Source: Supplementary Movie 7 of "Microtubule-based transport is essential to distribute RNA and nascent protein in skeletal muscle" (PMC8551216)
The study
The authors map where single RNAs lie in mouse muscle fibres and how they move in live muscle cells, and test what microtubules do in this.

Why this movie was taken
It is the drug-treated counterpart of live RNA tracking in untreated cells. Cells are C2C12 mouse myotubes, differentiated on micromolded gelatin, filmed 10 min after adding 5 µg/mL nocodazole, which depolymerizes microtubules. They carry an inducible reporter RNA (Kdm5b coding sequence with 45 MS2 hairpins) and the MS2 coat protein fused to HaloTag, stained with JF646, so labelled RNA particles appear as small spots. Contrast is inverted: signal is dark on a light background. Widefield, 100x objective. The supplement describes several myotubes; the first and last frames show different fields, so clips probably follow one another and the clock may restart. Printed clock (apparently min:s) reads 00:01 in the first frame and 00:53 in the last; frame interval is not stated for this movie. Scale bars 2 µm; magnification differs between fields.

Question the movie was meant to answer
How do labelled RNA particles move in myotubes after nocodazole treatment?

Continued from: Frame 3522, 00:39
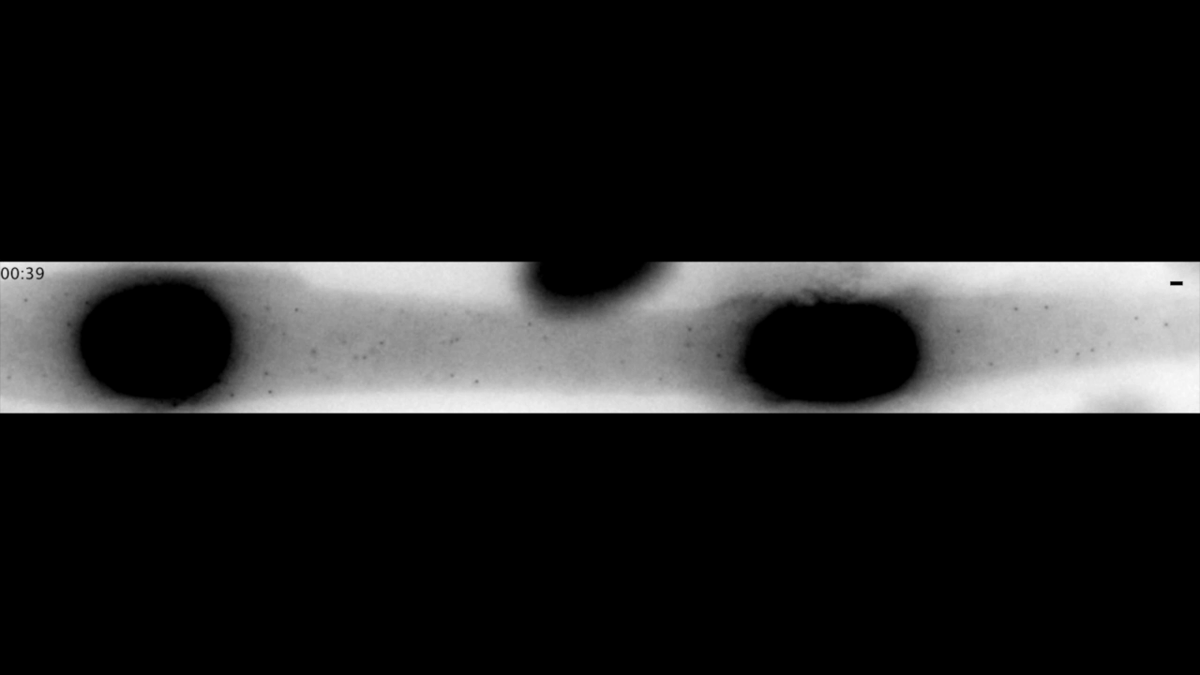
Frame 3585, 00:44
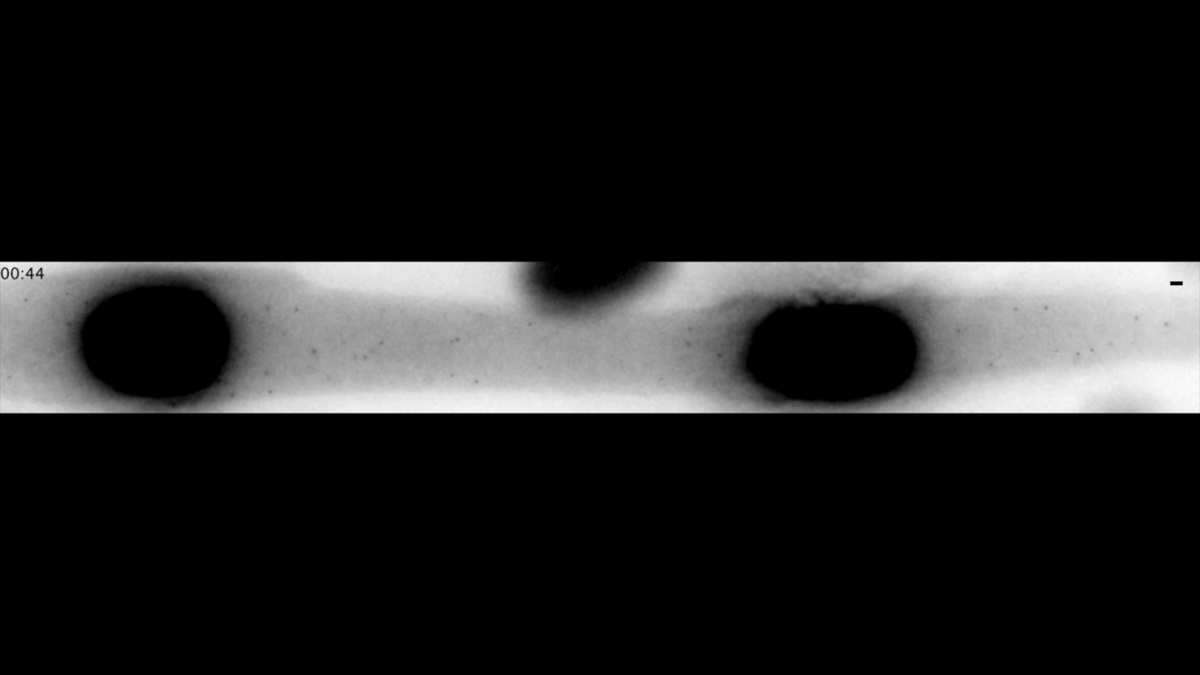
The clear RNA particles in this fourth myotube stay caged for another five seconds, and two neighbours below the third nuclear body show how differently they can appear while staying put. One remains sharp throughout and shifts by less than 0.1 µm. The other, about 3 µm away and half as strong, drops in and out of view in single frames, yet averaged over a few seconds it is always there, at the same site and nearly the same strength. Its flicker is therefore mostly image noise, and neither escape nor large excursions in depth are needed. It may carry fewer labels or sit farther from focus.

Elsewhere, the mid-cell group and the particles flanking the second nucleus keep their arrangement, and none runs along the axis.

The third nuclear body loses solid saturation along its margin without its outline shifting much. The field also dims in this interval, so falling signal, partly bleaching of coat-protein label, fits better than nuclear movement or contraction.

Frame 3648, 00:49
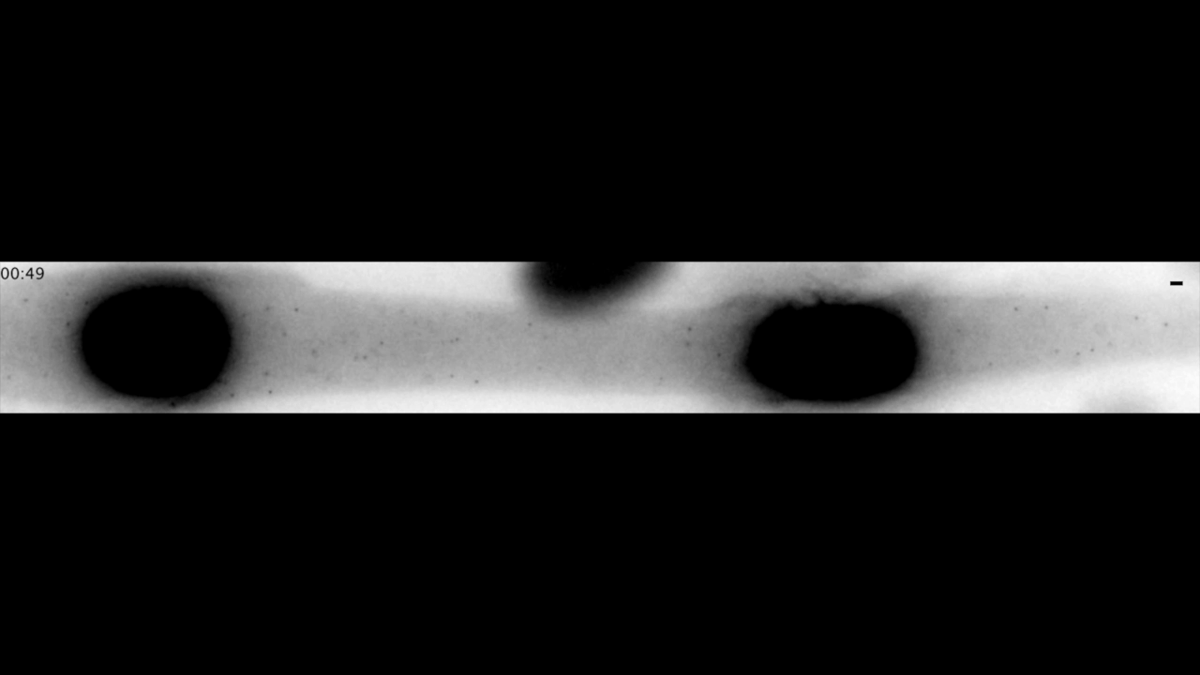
The clear RNA particles in this fourth myotube stay caged for another five seconds. The mid-cell group, the compact particle near the lower edge and those beyond the second nucleus remain within about 0.1 µm of their sites. None runs along the axis, whereas free diffusion at 0.1 µm²/s would have carried them about 1.4 µm.

Two dim particles in the cytoplasm below the third nuclear body, roughly 13 µm apart, vary in contrast from frame to frame at fixed positions. Averaged over a few seconds both persist, so they are confined RNAs near the detection limit rather than ones escaping or being lost.

The third nuclear body's saturated core shrinks further, while its surrounding glow and outer limit move much less. This fits falling coat-protein signal, probably bleaching, better than nuclear contraction. The mottling appearing at its margin probably marks signal dropping just below saturation, not chromatin structure or transcription sites.

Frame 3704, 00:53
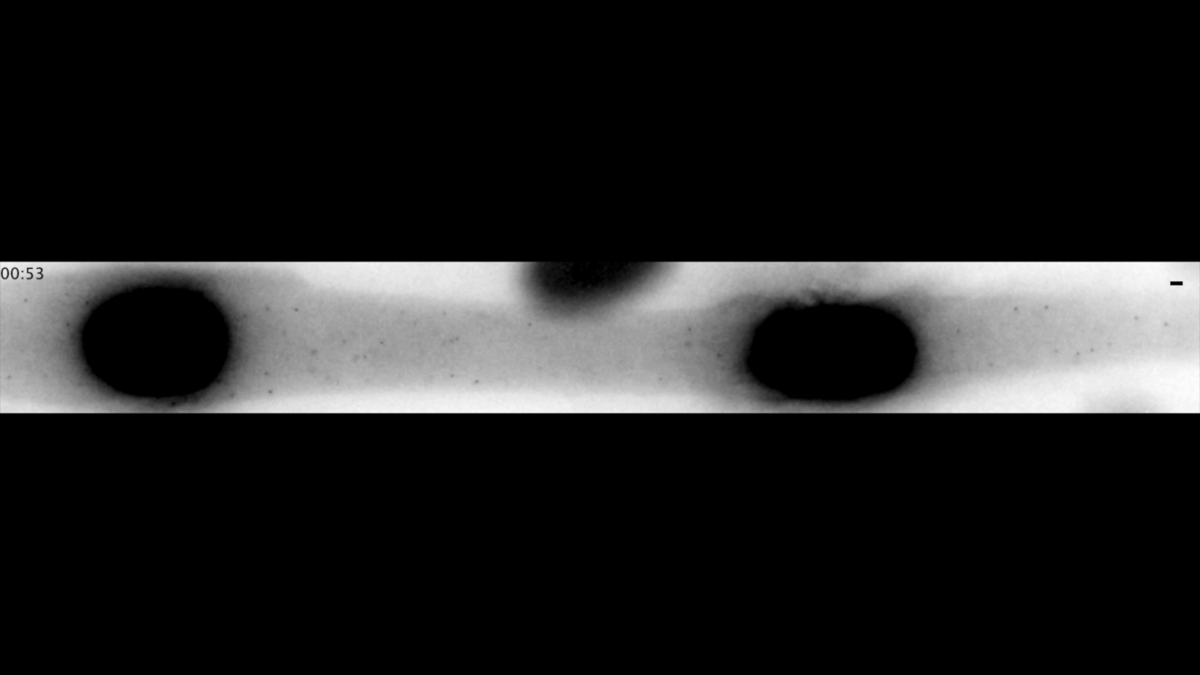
The clear RNA particles in this fourth myotube stay caged to the end of the clip, and those below the third nuclear body make the point well. The steadiest particle there remains visible throughout and shifts by less than about 0.1 µm. Its dim neighbour about 3 µm away, and a dimmer one some 13 µm farther along, are weak but persist at their sites to the end, so low contrast here does not mean that an RNA has left.

The particles between the nuclei and beyond the second nucleus also hold their sites: from start to finish they have typically shifted by about 0.05 µm, and the largest by about 0.25 µm, although free diffusion at 0.1 µm²/s would have carried them nearly 5 µm. The faint wanderer beside the first nucleus, which covered nearly 2 µm in the first 23 seconds, is by now too weak to follow with confidence.

All four treated myotubes therefore show most RNAs confined locally, with a few exceptions and no long run. Microtubule loss would explain the missing long runs, but the caging probably has another source, such as the crowded cytoplasm or actin, and untreated cells are needed to separate the two.

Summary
Myotubes are too long for large RNA-protein particles to cross quickly by diffusion, and microtubules are thought to carry RNAs along them. Here, ten minutes after nocodazole, most coat-protein-labelled reporter RNAs stayed close to fixed sites in four successive myotubes, each followed for about 53 s. In the first, clear particles ended within about 0.25 µm of their start. The second kept a dense crowd beside one nucleus and a few RNAs in its far taper. The third held sparse particles far from any visible nucleus, and the fourth was stillest, with typical shifts of 0.05 µm. Displacement built up slowly, and less than in proportion to time, which suggests caging in a slowly creeping matrix. A few RNAs were exceptions. In the second myotube, one ran about 1.4 µm along the axis between 00:45 and 00:51 and another wandered about 2 µm; in the third, one crept nearly 2 µm across the cell; in the fourth, a faint one wandered nearly 2 µm. Dim particles that flickered in the fourth myotube persisted at their sites. RNAs far from nuclei were probably delivered before the drug acted or made locally.

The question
After nocodazole, most traceable RNA particles jiggle locally within 0.05 to 0.4 µm, with apparent mobility of about 0.00003 to 0.0002 µm²/s, far below the 0.1 to 0.4 µm²/s of β-actin mRNA in fibroblasts (PMC4764586). Long runs are absent, and only one short directed-looking run was found. In two untreated myotubes from the same study, tracked the same way, roughly a third of particles ranged over more than 0.5 µm within a minute, against about one in twenty here, and typical mobility was about ten times higher. Untreated cells also contain long directed runs, but many nearly still particles too. So nocodazole goes with less movement, while local confinement itself does not require the drug. The comparison is between different cells and particle densities, microtubules are unlabelled, and crowded or very fast particles escape tracking, so cause is supported but not proved.

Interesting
1. RNAs are held with different tightness: some stay within 0.1 µm, others wander several times farther. This could mean binding versus caging; differences between particles are fairly certain, the cause is not. Track particles in three dimensions with fiducials, add latrunculin to disrupt actin or puromycin to release polysomes, and label ER and myofibrils.

2. RNA crowds one nucleus in the second myotube but spreads more loosely in the fourth. The pattern is clear, but one nucleus's higher reporter output, slow escape or retention could explain it. Image transcription sites and RNA by smFISH after timed induction, with and without nocodazole.

3. An RNA in the second myotube sits still for 45 s, moves 1.4 µm along the axis at up to about 0.5 µm/s, and stops, while its neighbour stays put. The movement is certain; its motor is not. A drug-resistant microtubule is plausible, since nocodazole left about half of the detyrosinated pool in muscle fibres (PMC10171867), but actin or a hop between pockets would also fit. Label tubulin in the same cell, and add an actin or myosin inhibitor after nocodazole.

